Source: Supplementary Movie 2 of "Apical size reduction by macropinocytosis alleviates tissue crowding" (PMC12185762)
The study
The authors use the surface epithelium (epidermis) of developing Xenopus embryos to ask how an epithelium copes with crowding, both during normal development and under externally applied compression. They use live imaging, drug treatments, tissue explants and simulations.

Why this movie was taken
It is part of the first, basic description of actin behaviour at the apical surface of the epidermis, in late-stage embryos (stage 34 or later), with no drug treatment or compression described. The embryo expresses Lifeact fused to a fluorescent protein (shown in grey; label "LifeAct"), which reports filamentous actin; in this study it is supplied by mRNA injection at the two- or four-cell stage. Live embryos were imaged in anaesthetic (tricaine) by confocal microscopy. There is a single panel, closely framed on one epidermal cell with parts of its neighbours. One frame is taken per minute, and the printed clock runs from 0 to 17 min. No scale bar is visible in the frames supplied.

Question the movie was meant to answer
How does actin at the apical surface of an epidermal cell behave over time, where in the cell, and over what period?

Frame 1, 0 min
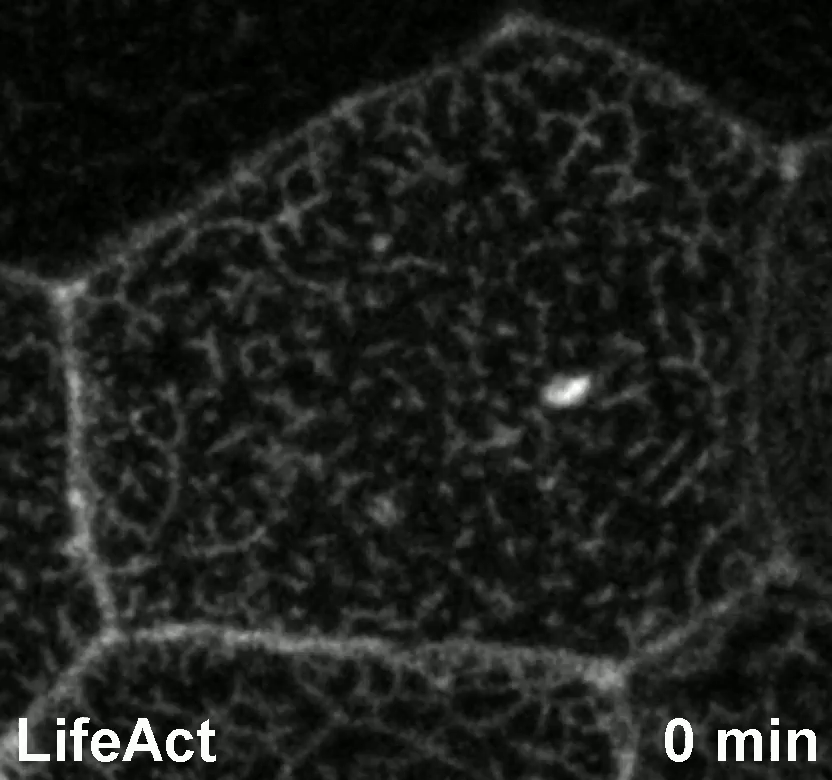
The embryo's outer epidermis is a sheet of polygonal cells sealed by junctions, and each cell has two main pools of apical F-actin: a belt along the cell-cell junctions, and a thin medial cortex beneath the free surface. In other epithelia, myosin II pulls on both, so their assembly and turnover set apical area, stiffness and the tension passed to neighbours, properties that matter when cells are crowded. Filming one unperturbed cell each minute tests whether the medial pool is steady or reorganises, and where and for how long.

At the start, Lifeact marks a continuous junctional belt, strongest at several vertices where three cells meet and faint along one side. The medial cortex is a sparse, irregular mesh of short filaments or bundles, with open loops near the junctions and a few straight, parallel bundles to one side, so no cell-wide contractile array is evident. Against this, the cell holds one compact, very dense F-actin accumulation, off-centre and away from any junction. It could be a newly nucleated patch, a condensing contractile focus, actin around an internalised vesicle or a stable aggregate; its lifetime and movement should help distinguish these. The neighbour below has a denser mesh, while some others label weakly, probably because they inherited less injected mRNA.

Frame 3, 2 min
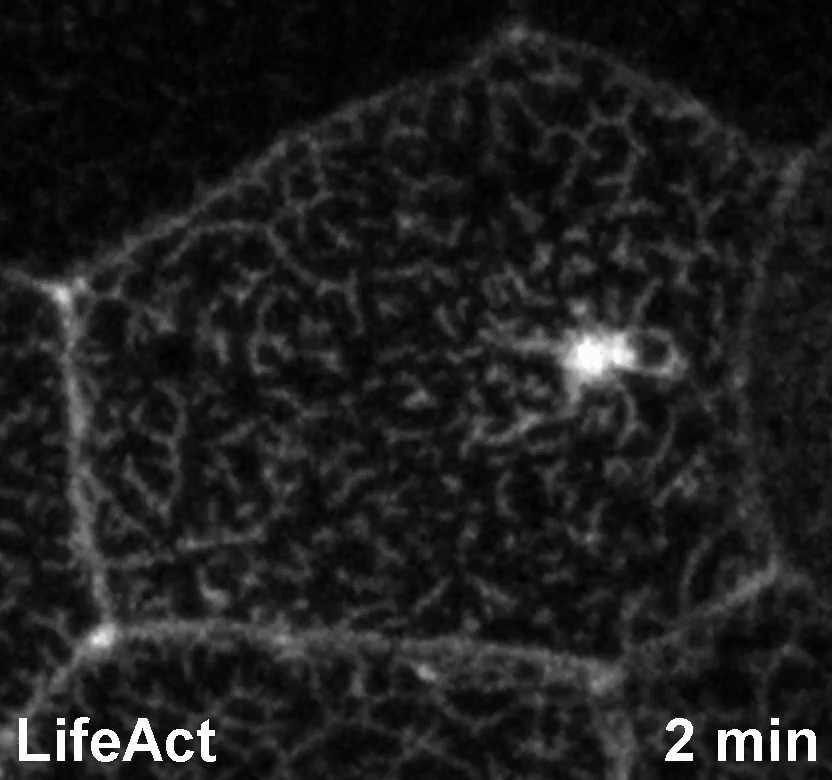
The cell is building a medial actin focus fast: within a minute the compact accumulation expands into a much larger dense core, and by 2 min filament bundles radiate from it into the surrounding mesh, the longest pointing toward the cell's middle. A stable aggregate now looks unlikely. New nucleation, by Arp2/3 or formins, probably supplies some of this F-actin, while the aster-like arms suggest that myosin II may also be gathering existing cortical filaments inward. Lifeact alone cannot separate the two.

A thin actin ring around an unlabelled space appears beside the core at 1 min and persists at 2 min on the side nearer the weakly labelled junction. It could be an actin-coated vesicle or membrane invagination, or simply a mesh opening framed by bundles, so the vesicle idea stays open.

The short medial filaments elsewhere rearrange from minute to minute, and the nearby parallel bundles have largely lost their order. The cell outline barely changes, so any pulling has not yet clearly reduced apical area.

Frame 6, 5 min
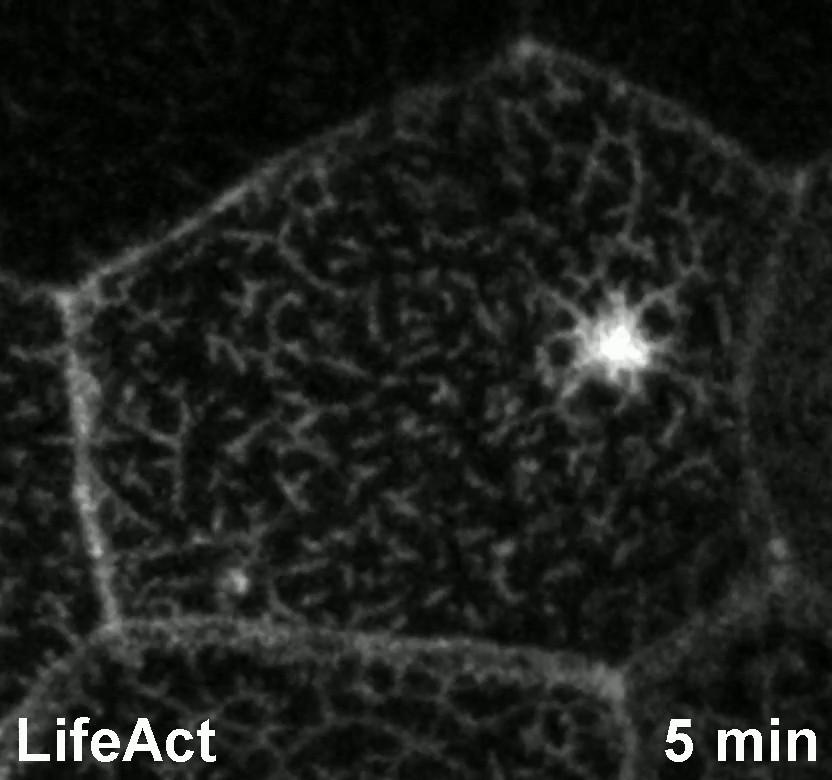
The medial focus is maturing into a radially symmetric F-actin aster. By 3 min the elongated core has rounded up and lost most of its side extensions, apart from one long bundle toward the lower junction. At 4 min it becomes dense and spiky, and by 5 min short arms project on nearly all sides and join the surrounding mesh. This compact-then-spread sequence could mean that myosin first gathered local filaments and new polymerisation then rebuilt the arms, but pulling alone could also align them.

The earlier single ring shrinks against the core at 3 min, and by 5 min several similar openings lie between the arms. Mesh gaps framed by bundles now seem likelier than one actin-coated vesicle.

The reorganisation stays local: distant mesh keeps remodelling without visibly streaming inward, and the cell outline barely changes, so any contraction is not shrinking the whole apex. A small new F-actin spot near the lower junction at 5 min may be a second focus, but needs to persist.

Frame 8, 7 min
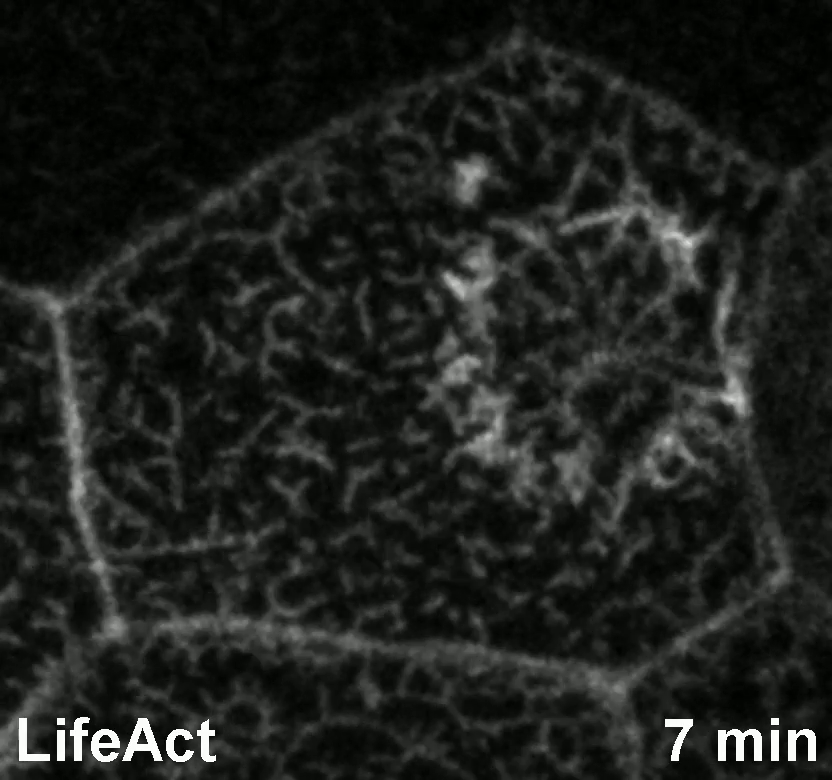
The cell has dismantled its dense medial focus and now carries an expanding ring of F-actin, probably the start of a circular ruffle, a ring-shaped fold of apical membrane pushed out by actin. By 6 min the core has lost most of its Lifeact signal and broadened into a loose, branched network. By 7 min only a fine, dim mesh remains there, encircled by a broken band of dense patches and short bundles that reaches the nearby weakly labelled junction. The patches are brighter than the network at 6 min, favouring new polymerisation at the front with disassembly behind it over simple recoil.

In cultured cells, circular dorsal ruffles often start as a spot, expand as a ring and precede macropinocytosis, the bulk uptake of fluid (PMC5481797). Companion films of this epidermis show similar rings preceding uptake of dextran from the medium. Membrane height and uptake are not visible here, so a flat cortical wave, like the Rho-driven waves of frog oocytes and embryos (PMC4905281), remains possible.

The aster was therefore a short-lived stage, and the small spot near the lower junction did not persist. One isolated patch appears outside the ring, toward the upper junction; mesh beyond it and the cell outline change little.

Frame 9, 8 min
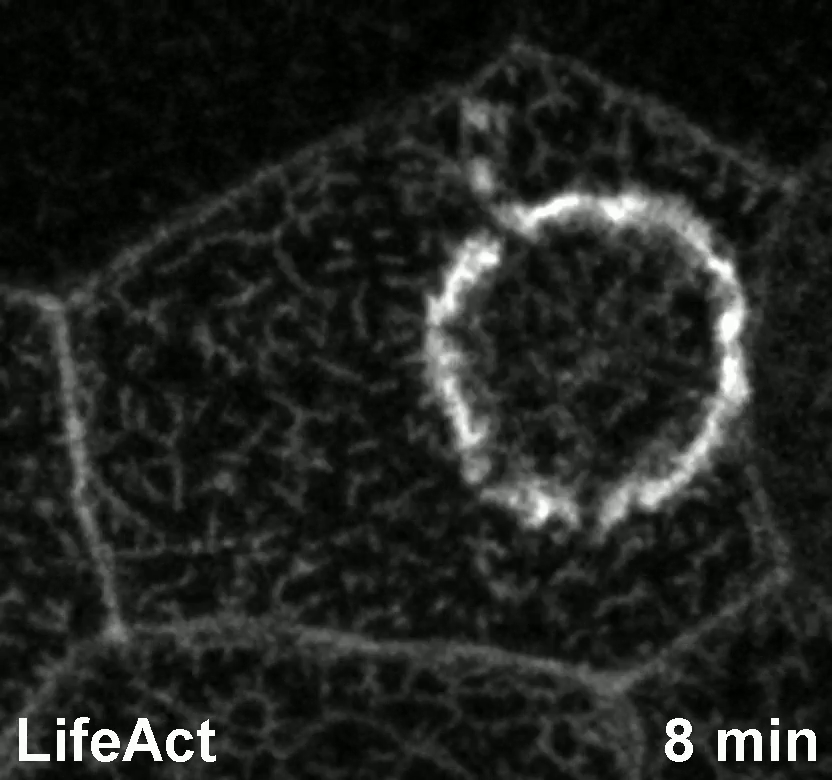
The cell has built the broken band into a nearly continuous, dense F-actin ring while still pushing it outward: in one minute the mean radius grows by roughly 12% and the Lifeact signal in the band about triples. The ring now encloses about a fifth of the apex, leaving a fine, dim mesh where the aster stood, and a few gaps remain. A beaded strand runs from it toward the upper junction.

This fits a circular ruffle reaching its full width. In amoebae, such cups form when actin assembles around the rim of a spreading signalling domain, and stop widening when the domain stalls (PMC7616836); whether that applies here is a guess. A flat contractile ring would look similar from above, because Lifeact reports neither membrane height nor force.

The ring runs up against the weakly labelled junction without clearly bending it further, and the cell outline stays almost unchanged. The cell's distant medial mesh dims by about a tenth, which may be the first sign that the ring is drawing on actin, or on Lifeact itself, from elsewhere. Later narrowing would fit closure of a cup; further spread would favour a travelling wave.

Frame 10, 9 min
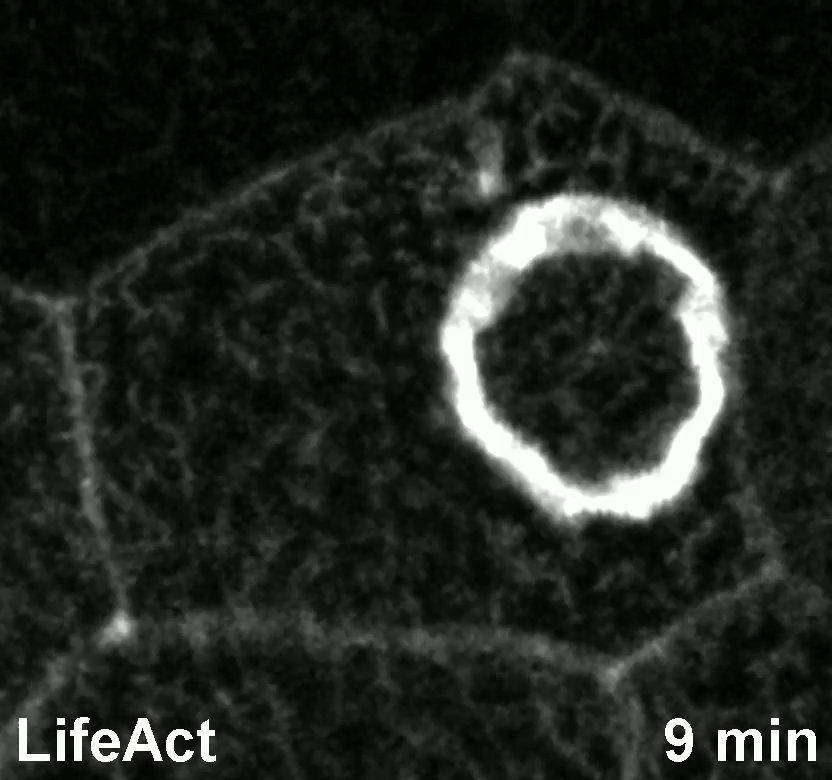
The cell has sealed the ring and begun to close it. The remaining gaps fill within a minute, the F-actin band thickens and brightens to saturation, and its mean radius falls by about 13%, most clearly on its two sides, including the one beside the weakly labelled junction. The inner edge moves in further because the band also thickens. Outward spread has therefore reversed, as in circular ruffles that expand and then contract toward their centre (PMC5481797).

Two engines could drive this. In a companion film of this epidermis, active myosin II decorates a similar ring, which supports actomyosin narrowing. In cultured cells and amoebae, however, rings can close without myosin II, by inward-moving polymerisation (PMC5481797, PMC7616836). The rise in F-actin shows that assembly continues in either case.

The ring is less circular, with straighter stretches along its lower part, so closure or anchorage is uneven. Toward the upper junction, dense strands flank a dimmer pocket, probably bundles not yet merged.

Several vertices shift inward and the apex loses about 5% of its area, so it is starting to shrink. The cell's own mesh loses contrast more than its neighbour's; a small focus shift may contribute, but part of the loss belongs to this cell.

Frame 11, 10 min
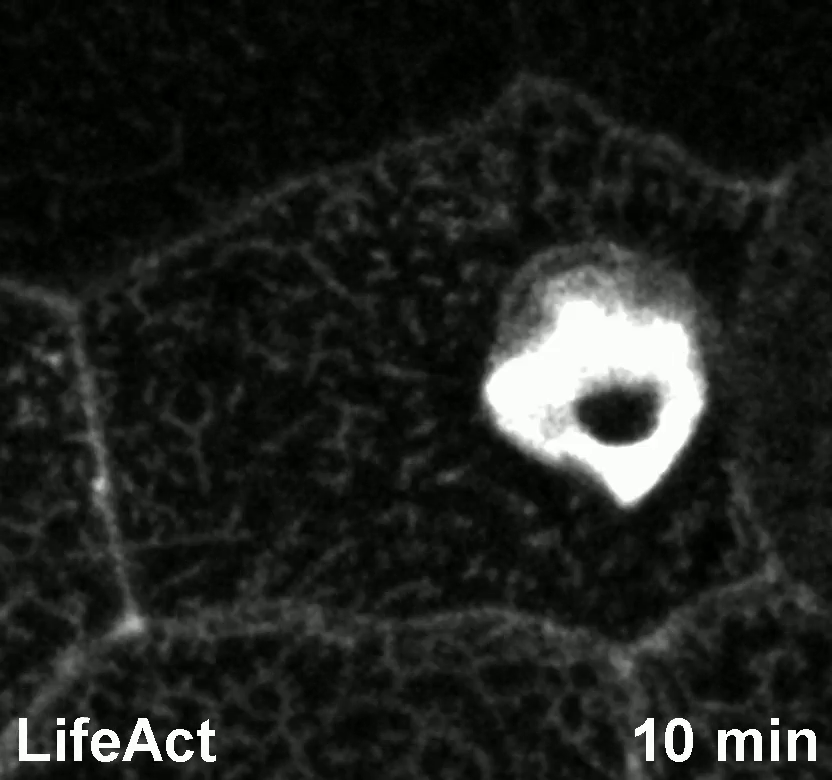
The cell is now closing the ring at high speed: in one minute the enclosed opening shrinks to roughly a tenth of its area, while the band becomes a thick, saturated mass. If this is a circular ruffle, its lip is drawing shut like a sphincter over the fluid it surrounds, although the fluid is not labelled here. Myosin II pulling and inward-moving polymerisation could each contribute.

Closure is lopsided. The side facing the upper junction sweeps furthest, leaving a dim F-actin fringe that is probably disassembling or a sloping part of the fold. The lower tip hardly moves and is drawn to a point, as if held by the surrounding cortex.

Several vertices shift toward the ring from different sides, most clearly the top one, which simple drift cannot explain; the apex is now roughly a tenth smaller than two minutes earlier.

The cell's distant medial mesh has lost over a third of its signal since 7 min, while the lower neighbour's mesh changes far less. The depletion therefore belongs mainly to this cell. Actin networks in shared cytoplasm compete for limited subunits (PMC6586355), so the ring may be starving the mesh; sequestration of Lifeact by so much new F-actin could also contribute.

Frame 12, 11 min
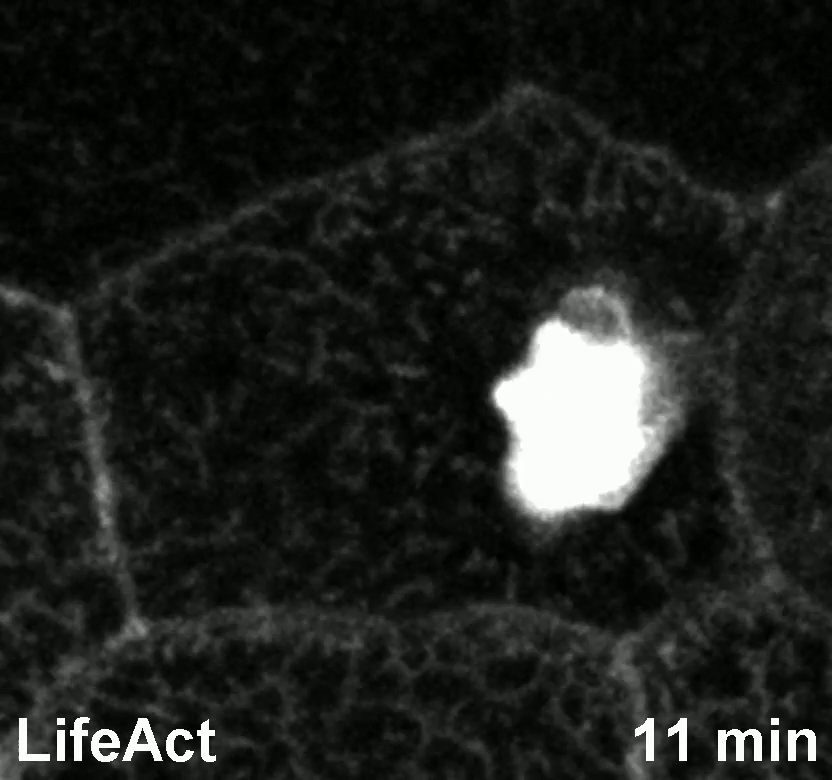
The cell has finished closing the ring: the remaining opening disappears within a minute, leaving one solid, saturated F-actin mass with a smaller overall footprint. For a macropinocytic cup this would be the moment when the lips meet over the trapped fluid, but neither membrane fusion nor a vesicle can be seen in this channel, and saturation hides any small lumen.

The closure remains asymmetric. The sides facing the weakly labelled and upper junctions retreat most, with a dim fringe beside the former, while the lower edge spreads toward the cell's middle into cortex that was outside the ring. That gain probably needs new assembly or a shift of the whole mass, not constriction alone. The sharp lower tip is gone, so any anchorage there was at most transient. A thin-rimmed dim pocket persists toward the upper junction, probably a strand or fold not yet drawn in.

The top vertex and adjoining junction move slightly further toward the focus, and the weakly labelled junction seems to bow toward it, supporting modest, local apical pulling. The distant mesh is now at about half its starting signal while the lower neighbour's mesh stays bright, so the cell's medial F-actin, or the Lifeact available to mark it, is depleted while the mass exists.

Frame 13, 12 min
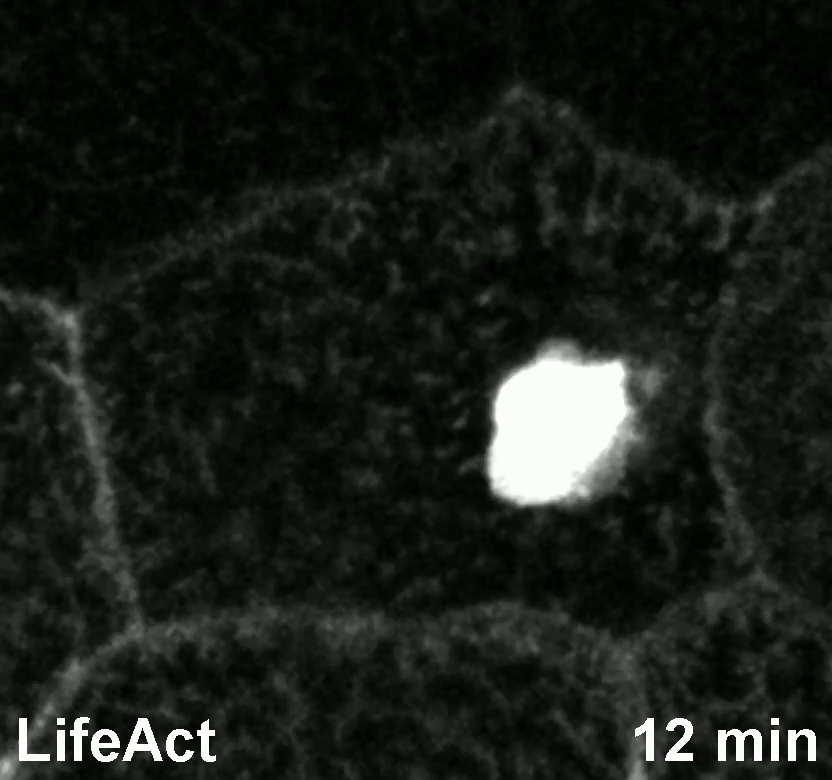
The cell is now compacting the solid F-actin mass as a unit: its saturated area falls by roughly a quarter to a third in a minute, and its lobed outline smooths. The pocket toward the upper junction is reduced to a small nub, supporting the idea that its rim was a strand or fold not yet drawn in, although disassembly could also remove it. The fringe facing the weakly labelled junction thins and leaves a faint separate patch, probably cortex that is detaching or depolymerising.

Pulling on the apex is clearer. The weakly labelled junction bows further toward the focus, and the vertices at both its ends shift inward, while the far junction barely moves. This asymmetry fits force transmitted through the short stretch of cortex between focus and nearest junction, and argues against whole-field drift. The apex is now roughly a fifth smaller than at the start.

Myosin II may drive the compaction: in a companion film of this epidermis, active myosin fills the closed ring and stays bright after Lifeact has faded. Saturation hides whether total F-actin here is still rising or already falling. The distant mesh remains at about half its starting signal.

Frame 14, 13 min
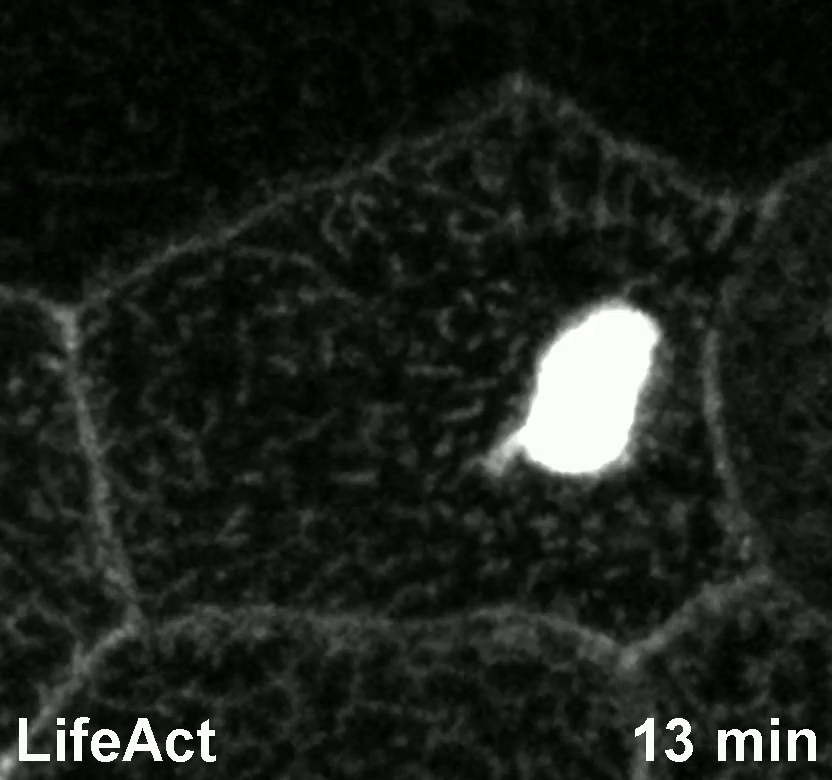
The cell is now moving its F-actin focus bodily across the cortex: within a minute the mass shifts toward the upper end of the weakly labelled junction and elongates along that path, without losing area. Compaction has therefore stopped for now, though saturation still hides internal density. Unequal traction, with attachments on the medial side giving way first, could cause the shift, as could assembly at the front with disassembly behind. A strand left at the trailing side looks like a stretched tether, probably slightly favouring traction. The faint patch I called detaching now lies at the advancing edge, so it may instead have been incorporated.

The weakly labelled junction stays bowed, its bend apparently shifting with the focus, which supports local mechanical coupling. The top and lower vertices move slightly outward, but the apex gains only a few per cent of its area, too little to call relaxation. Medial filaments further across the cell are weakly aligned toward the focus, consistent with tension in the cortex.

The distant mesh regains about a fifth of its signal, more than the neighbour's does, so the cell is beginning to rebuild its medial cortex while the focus is still dense.

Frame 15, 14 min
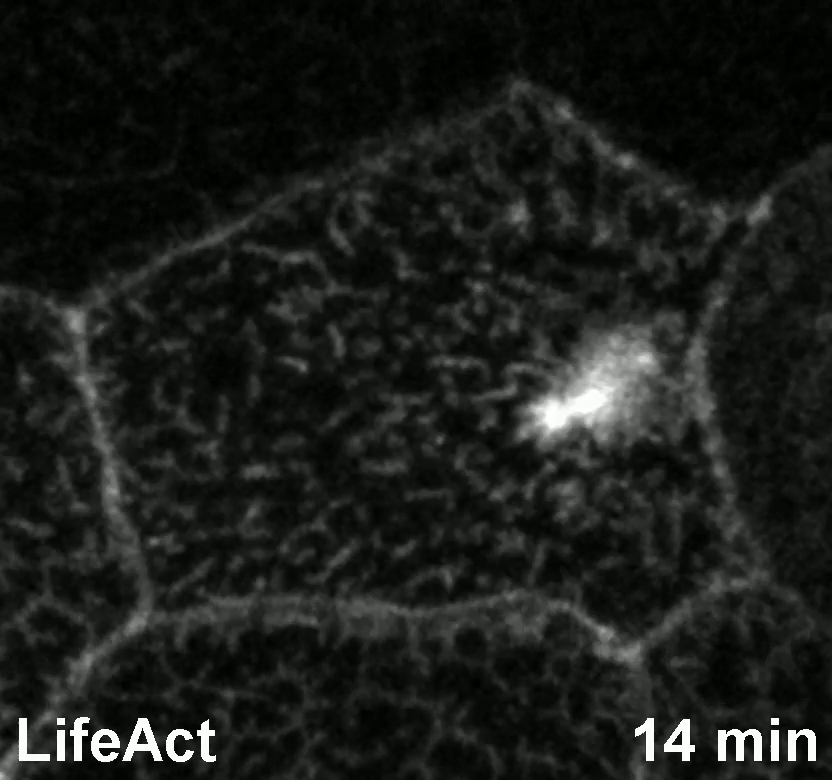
The cell is now rapidly dismantling its contracted F-actin focus: within a minute the saturated mass gives way to a diffuse cloud of Lifeact signal around one short, dense bundle. Net depolymerisation is probably the main cause. In a companion film of this epidermis, side views show a tall actin column vanishing as a dextran-filled vesicle appears just beneath the surface, so the actin may here be stripping from a newly internalised macropinosome. No vesicle is visible in this movie, and some of the haze could be actin moving below the imaging plane.

Loss is uneven. The dense remnant lies on the medial side, near where the trailing strand joined, while the lower part has nearly vanished and a thin haze reaches toward the weakly labelled junction. The shift at 13 min therefore did not become sustained migration.

The distant mesh recovers to about four fifths of its starting signal as the focus empties, consistent with actin, or Lifeact, being released back to the rest of the cell. The weakly labelled junction bows further inward, the far junction also moves inward, and the lower junction becomes wavier, so mechanical recovery may lag F-actin loss, or the remnant may still pull.

